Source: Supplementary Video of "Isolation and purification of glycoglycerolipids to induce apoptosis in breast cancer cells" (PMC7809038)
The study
The authors grow the cyanobacterium Synechocystis sp. PCC 6803, extract its lipids, purify the glycolipid MGDG (monogalactosyldiacylglycerol) and test it on human breast cancer cell lines and normal fibroblasts.

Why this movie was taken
It belongs to the basic description of the starting culture, before lipid extraction. It appears to be the time-lapse behind Figure 1a, although the supplied caption says only "Supplementary Video". It shows wild-type Synechocystis cells, with no drug treatment; cultures were grown in BG11 medium at 30 °C under fluorescent lamps. Imaging was on a scanning laser inverted confocal microscope. No added stain is mentioned; the paper says red colour indicates photosynthetic pigments. The display runs from dark red to yellow-white, presumably with brightness, but no colour key is given. Single panel. Scale bar 5 µm. The printed clock reads 12:00:00 AM in both the first and last frames, so it gives no usable timing; the frame interval is not stated.

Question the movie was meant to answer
What do the cultured cells look like by their pigment fluorescence, and does anything about them change over the recording?

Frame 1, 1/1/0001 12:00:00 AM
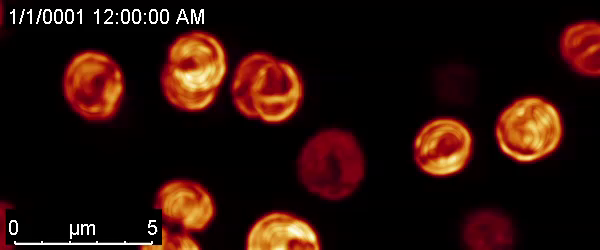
These are wild-type Synechocystis cells, single-celled cyanobacteria about 2 µm across, seen by what is presumably the natural fluorescence of their own photosynthetic pigments. In this species chlorophyll a sits in photosystems embedded in thylakoid membranes, and phycobilisomes attached to those membranes harvest light and pass the energy on. MGDG, the lipid the authors later purify, is the main lipid of these membranes, so the signal marks where most of it should lie, without measuring it.

The cells carry organised thylakoids: pigment follows curved bands near the envelope and encloses a darker interior in several cells, where other work places the nucleoid and carboxysomes. The bands probably represent groups of membrane sheets, since single thylakoids are too closely spaced for ordinary confocal microscopy to separate. Several cells sit in pairs, two of them with overlapping outlines. These may be daughters still attached after division, as expected in a growing culture, but cells lying on one another would look similar. A few cells are much dimmer and blurred, which fits lying outside the focal plane at least as well as having less pigment.

The recording asks whether this pigment pattern stays stable; one frame cannot show growth, division or bleaching.

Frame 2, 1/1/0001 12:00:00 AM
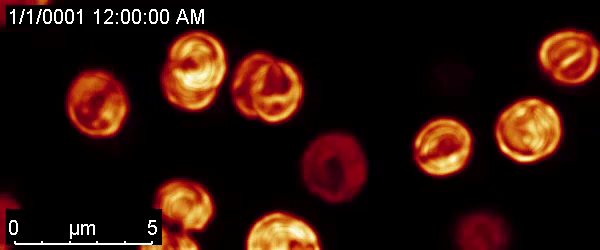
Some cells are shifting and probably turning while others stay put, so the culture splits into loosely held and firmly settled cells. The cell at the far left has moved by roughly a third of its diameter, and one near the opposite edge has come further into view. The dim cells shift slightly too. Directions differ and several neighbours have not moved, which argues against stage drift. Brownian jostling of unattached cells is the simplest explanation; *Synechocystis* can also crawl with type IV pili, but without timing or a sustained track this movie cannot show that.

The cell coming into view carries a bright pigment band across its interior, running between two thin places in its peripheral thylakoid ring, one of them slightly notched. Thylakoids of two future daughters lining a forming septum might look like this; in other work on this species they separate late in division (PMC2040150). A membrane fold or two overlapping cells would fit as well, so it is only a candidate dividing cell.

The far-left cell's pigment pattern also changed, as rolling or tilting through the focal plane would produce without membrane remodelling. The settled cells keep their bands, with no obvious bleaching, growth or completed division. Both overlapping pairs stay together, which still fits either attached daughters or stacked cells.

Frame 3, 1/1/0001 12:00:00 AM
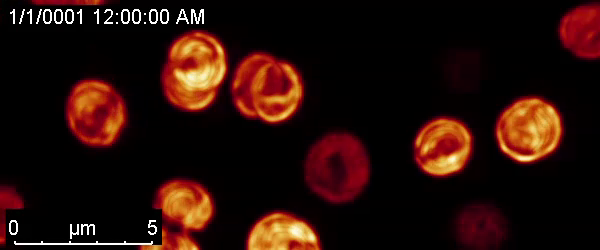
The loosely held cells keep moving in three dimensions while the settled ones hold their position. The cell that earlier showed a pigment band across its interior now lies farther toward the edge of the field and is much dimmer and blurred. It is probably the same cell, because a faint streak with a similar slant remains inside it. Its nearest neighbour stays sharp and nearly as bright, so a focus shift of the whole field or general bleaching does not explain the loss. The cell has most likely drifted out of the focal plane, and a sudden loss of its pigment is unlikely. This strengthens the earlier view that dim cells need not be pigment-poor.

The far-left cell has moved again, by about 0.3 to 0.4 µm, and shows a more continuous peripheral thylakoid band, as expected if it rolled or tilted. In the settled cells and both overlapping pairs, the thylakoid layout is essentially unchanged, with no visible growth or division.

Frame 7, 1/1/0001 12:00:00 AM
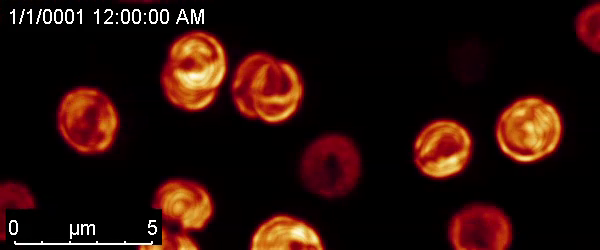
A dim cell near the lower edge of the field has probably come toward the focal plane, so its thylakoids now show as a distinct peripheral ring around a darker interior. Its signal rose step by step while its visible outline widened, as expected when the optical section passes from a cell's cap toward its middle. Pigment synthesis or growth confined to this one cell is a less likely explanation. Meanwhile the dim central cell became fainter and slightly smaller in outline, and the settled cells stayed about as bright. These opposite changes support independent vertical movement rather than refocusing or bleaching.

The far-left cell ends about 0.4 µm away, but part of its path doubled back, which favours Brownian jostling over directed crawling. Its dark interior and thick pigment patch on one flank keep nearly the same orientation, so slight tilting suffices here; extensive rolling is not needed. Both overlapping pairs remain together, and no cell visibly divides.

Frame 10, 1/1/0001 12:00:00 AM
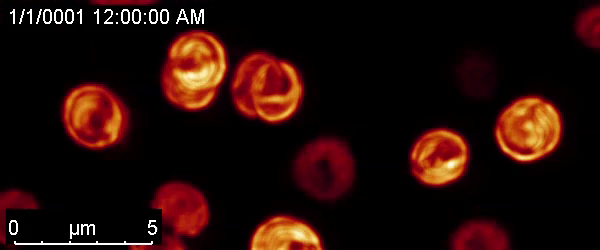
Two neighbouring cells at the lower left, partly hidden by the scale bar, have probably lifted or sunk out of the focal plane together. They shifted sideways by about 0.3 µm while still bright, then in one step dimmed abruptly and swung back by about 0.4 µm, so the loss of signal came with real movement. A faint trace of the upper cell's thylakoid pattern remains, so it has not lost its pigment layout. The two overlapping pairs stayed within a few per cent of their brightness, which argues against bleaching or a focus change across the field. Moving and dimming together suggests these two cells are attached, perhaps as daughters, though close contact would do. Fluorescence quenching confined to them is possible but less likely.

The lower-edge cell that had come into focus has faded again and lost its clear ring as it moved toward the edge. This reversal further weakens growth or pigment synthesis as the reason it brightened. The cell left of the far-right one moved about 0.3 µm and its thylakoid pattern shifted, probably by tilting. No cell visibly divided.

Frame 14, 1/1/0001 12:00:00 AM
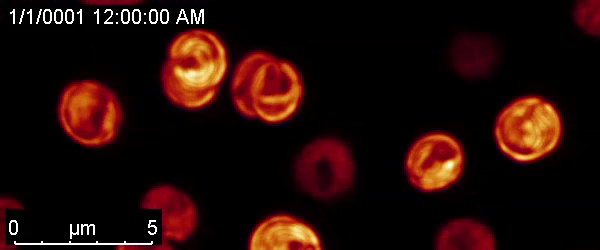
The loose cells keep drifting and turning, and one cell counted as settled now changes too. In the first overlapping pair, the partly covered lower cell fades by about a tenth relative to other settled cells and its free edge draws in slightly, by less than 0.1 µm, while its partner keeps its signal. That cell, or the pair, has probably tilted a little; general bleaching would not spare the partner. The second pair looks unchanged.

The two dim lower-left cells, which earlier left focus together, both shifted sideways by about 0.4 µm. This fits attachment, but other loose cells, including the one at the left edge, also moved that way, so a weak flow of medium could carry them all. Flow cannot be the whole story. The dim cell in the upper part of the field moved about 0.8 µm in another direction and brightened slightly, probably by rising or sinking toward the focal plane. The cell that had left focus beyond the far-right one edges back in, dim but with its slanting pigment band, so it had not lost its thylakoid layout.

The far-left cell moved only about 0.2 µm, but its dark interior narrowed to a slit, probably because it tilted. The cell left of the far-right one slid about 0.25 µm with its bright patch on the same flank. No cell visibly divided.

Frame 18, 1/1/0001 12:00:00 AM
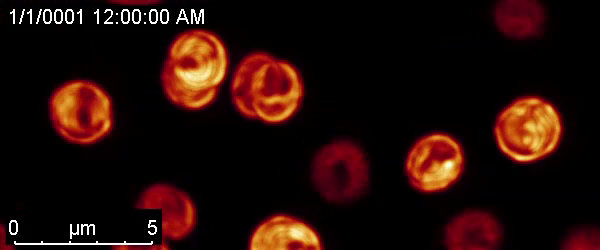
The free cells travel in different directions this time, which weakens the idea of one weak flow carrying them all. The dim upper cell moves about 2 µm obliquely toward the top edge and brightens after first fading. The far-left cell first moves toward the top edge too, by about 0.3 µm, then falls back and ends about 0.3 µm nearer the left edge, while the dim central cell drifts about 0.6 µm away from it. The upper cell's path bends, so Brownian motion or local currents suffice; with the cell out of focus and no clock, pilus-driven crawling cannot be tested.

The far-left cell's thylakoid bands sharpen at the lower periphery, and its dark interior becomes a central slit between two pigment-rich flanks. Its bands blur and reappear on different sides during the move, as tilting through the focal plane predicts. The visible lower-left cell regains a rim, so its pigment had not been lost.

The cell left of the far-right one now stays in place. Both overlapping pairs remain together, without visible division or general bleaching.

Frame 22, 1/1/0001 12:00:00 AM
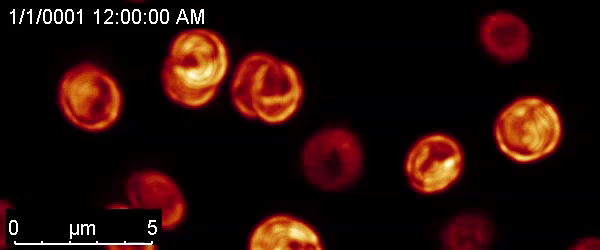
The left and central free cells move together this time, so a weak local flow through the medium again looks plausible. After wandering shifts, the far-left cell, the visible lower-left cell and the dim central cell all move about 0.4 to 0.8 µm toward the top edge in one late step. In that same step the lower cell of the first overlapping pair fades by a further tenth and its free edge draws in slightly the same way, so it is probably held less firmly than its partner. The upper dim cell moves the opposite way, so any current must be local or swirling, with Brownian motion added. The other settled cells do not move, so they are probably held to a surface. A rim of the second lower-left cell also emerges above the scale bar, which fits attachment to its neighbour but is equally expected from shared flow.

The far-left cell dims, then recovers with a sharper peripheral thylakoid band and a displaced, slanting dark interior, as expected from tilting. About half of that dimming is shared by the settled cells, so it does not come from the cell itself; the rest may be a vertical excursion. The upper cell now shows a ring around a darker centre, so it has probably come closer to focus. The second overlapping pair is unchanged, and no cell visibly divides.

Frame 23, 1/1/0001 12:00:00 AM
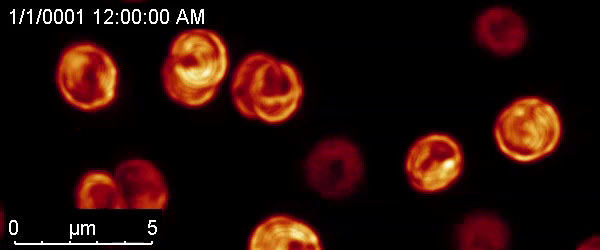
The two lower-left cells now look more like an attached pair, perhaps daughters, because they turn as a unit. The second cell emerges above the scale bar with a thick, bright thylakoid arc, moving more than 1 µm while its dimmer neighbour moves about 0.7 µm. They remain in contact as the line between them swings round. Free cells in a shared flow would not need to stay touching, although simple adhesion would do, and part of the pair is hidden. The second cell probably lies nearer the focal plane, so the pair is tilted.

The far-left cell moves about 0.75 µm toward the top edge, and its dark interior shifts from one flank toward the centre while pigment brightens on that flank, as tilting would produce. The central dim cell instead moves about 0.35 µm the opposite way and fades, so these cells no longer share one drift. The settled cells and both overlapping pairs keep their thylakoid patterns, without visible division or general bleaching.

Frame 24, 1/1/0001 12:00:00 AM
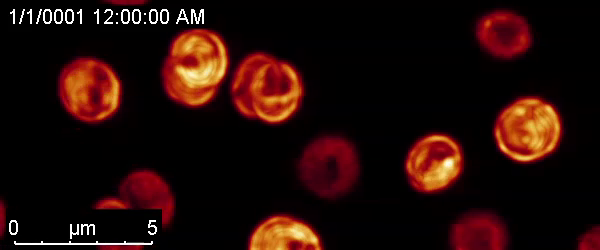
The lower-left pair swings back and still stays together, which strengthens the idea that these two cells are attached, though simple adhesion would do the same. The brighter cell sinks about 1 µm, back behind the scale bar, while its neighbour shifts about 0.5 µm. They remain in contact as the line between them turns. The far-left cell moves about 0.5 µm in a similar direction, undoing much of its last advance. Such reversal fits Brownian motion or a wavering local current better than steady pilus-driven crawling.

The far-left cell's dark interior narrows to an upright slit as pigment-rich membranes fill one flank and the lower peripheral band thins, again probably by tilting. The upper free cell brightens and shows a clearer thylakoid ring around a darker centre, so it has probably come closer to focus. The settled cells and both overlapping pairs keep their pattern and brightness, without visible division or general bleaching.

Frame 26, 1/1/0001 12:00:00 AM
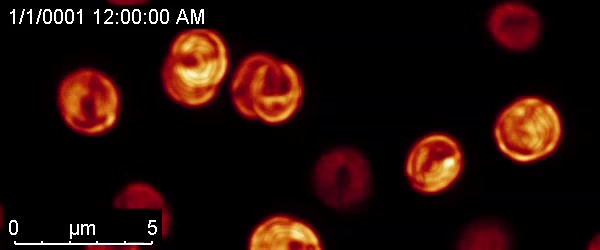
The free cells keep wandering separately, which again favours Brownian motion, perhaps with local currents, over one shared flow. The visible lower-left cell sinks about 0.5 µm early and then nearly stops, while the far-left and central free cells make most of their move toward the lower edge later, by about 0.3 to 0.4 µm. The upper free cell goes the other way, about 0.5 µm, then dims and loses its thylakoid ring with little further sideways movement, as expected if it sank or rose out of focus.

The far-left cell's band on one flank dulls, then pigment sharpens along its lower margin as its dark interior widens at the base. Tilting remains the simplest explanation. The second lower-left cell is now almost wholly hidden, so this interval cannot test whether the pair is attached.

The settled cells and both overlapping pairs hold their thylakoid pattern and brightness, without visible division or general bleaching.

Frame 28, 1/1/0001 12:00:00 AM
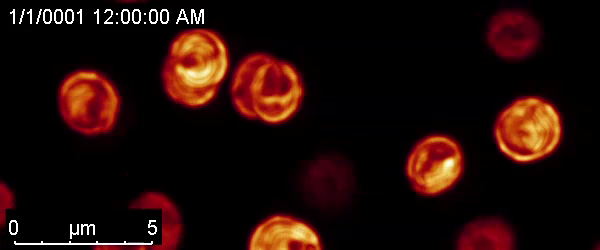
The free cells continue independent excursions through the focal plane, while the settled cells show that overall focus and pigment signal remain stable. The central free cell dims slightly in place, then shifts about 0.5 µm and almost disappears, losing the dark interior inside its thylakoid ring. Over the same interval the lower-edge cell brightens and begins to show a ring again. These opposite changes fit separate vertical movements.

The far-left cell moves about 0.25 µm and returns nearly to where it started, as Brownian jostling predicts. It does not regain its old pattern: its lower thylakoid band dulls, an upper arc sharpens, and a dark gap now separates the rim from pigment inside, so it has probably tilted.

The lower-left cell slides about 0.5 µm early, and the sliver visible beneath the scale bar, probably its partner, shifts the same way. This fits attachment, although a cell entering at the left edge moves similarly, so local flow remains possible. No division or general bleaching is visible.

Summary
Synechocystis packs its photosynthetic pigments into thylakoid membranes, seen here as curved peripheral bands around darker interiors. Throughout the movie the cells keep this organisation while behaving as two populations. The printed clock never advances, so only the order of events is known.

Settled cells (the second overlapping pair, the far-right cell, the upper cell of the first pair and the large lower cell) stay in place to within about 0.15 µm. Free cells wander. The far-left cell shifts about 1.2 µm toward the lower edge over the first four frames, stays near there until about frame 21, jumps back slightly past its starting height by frame 23, then reverses again. The cell left of the far-right one moves about 0.6 µm and tilts, mostly between frames 7 and 14, then nearly stops. Dim cells brighten, fade or leave the field separately, most likely by crossing the focal plane. Two lower-left cells dim in one step and later swing round together in contact. Reversing, mostly uncoordinated paths fit Brownian motion, perhaps with weak local currents. Tilting probably explains most pattern changes. No division is completed and no growth is visible.

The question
The movie answers this partly. The cells are roundish, about 2 µm across, with presumed pigment fluorescence in curved peripheral bands and arcs from first frame to last. What changes is mainly position, orientation and focus: compare the far-left cell in frames 1, 4, 23 and 28, and the fading central cell in the last. The far-right cell ends about 7% dimmer than it began, but all settled cells also dip together by 10 to 15% in single frames and recover without changing pattern, probably from illumination or detection. Strong bleaching is therefore excluded for settled cells, a few per cent is not. Without frame times, the movie cannot give rates or exclude slow growth or division. Without spectra, it cannot separate chlorophyll from phycobilisome signal, and it does not measure MGDG.

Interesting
1. Some cells stay fixed while neighbours wander. Type IV pili, which help this species adhere (PMC7076178), or secreted polysaccharide might anchor them, but nonspecific sticking is equally possible. The difference is clear, its cause unknown. Timed tracking of wild-type, pilus-deficient and killed cells would test it.

2. In the first overlapping pair the lower cell loses about a quarter of its signal relative to the far-right cell, and its free edge draws in by nearly 0.2 µm, much of it in two episodes (frames 10 to 13 and 21 to 22), while its partner does not fade. I favour a slow tilt of that cell or of the pair, with moderate confidence, over pigment loss. The large lower cell also rocks by about 0.1 µm early on. Fast z-stacks, with an independent label marking orientation, would separate tilt from thylakoid rearrangement.

3. The lower-left cells stay touching while the line between them turns, suggesting attachment (moderate confidence; kinship low). A cell at the right edge carries a pigment band running between two thin places in its peripheral ring and is a candidate dividing cell (low confidence). In the second overlapping pair the outlines cross, which suggests stacking more than a shared septum. In other work, separation of thylakoids between daughters accompanies septum closure (PMC2040150). Three-dimensional imaging with a membrane dye or labelled FtsZ over a full cell cycle would decide.

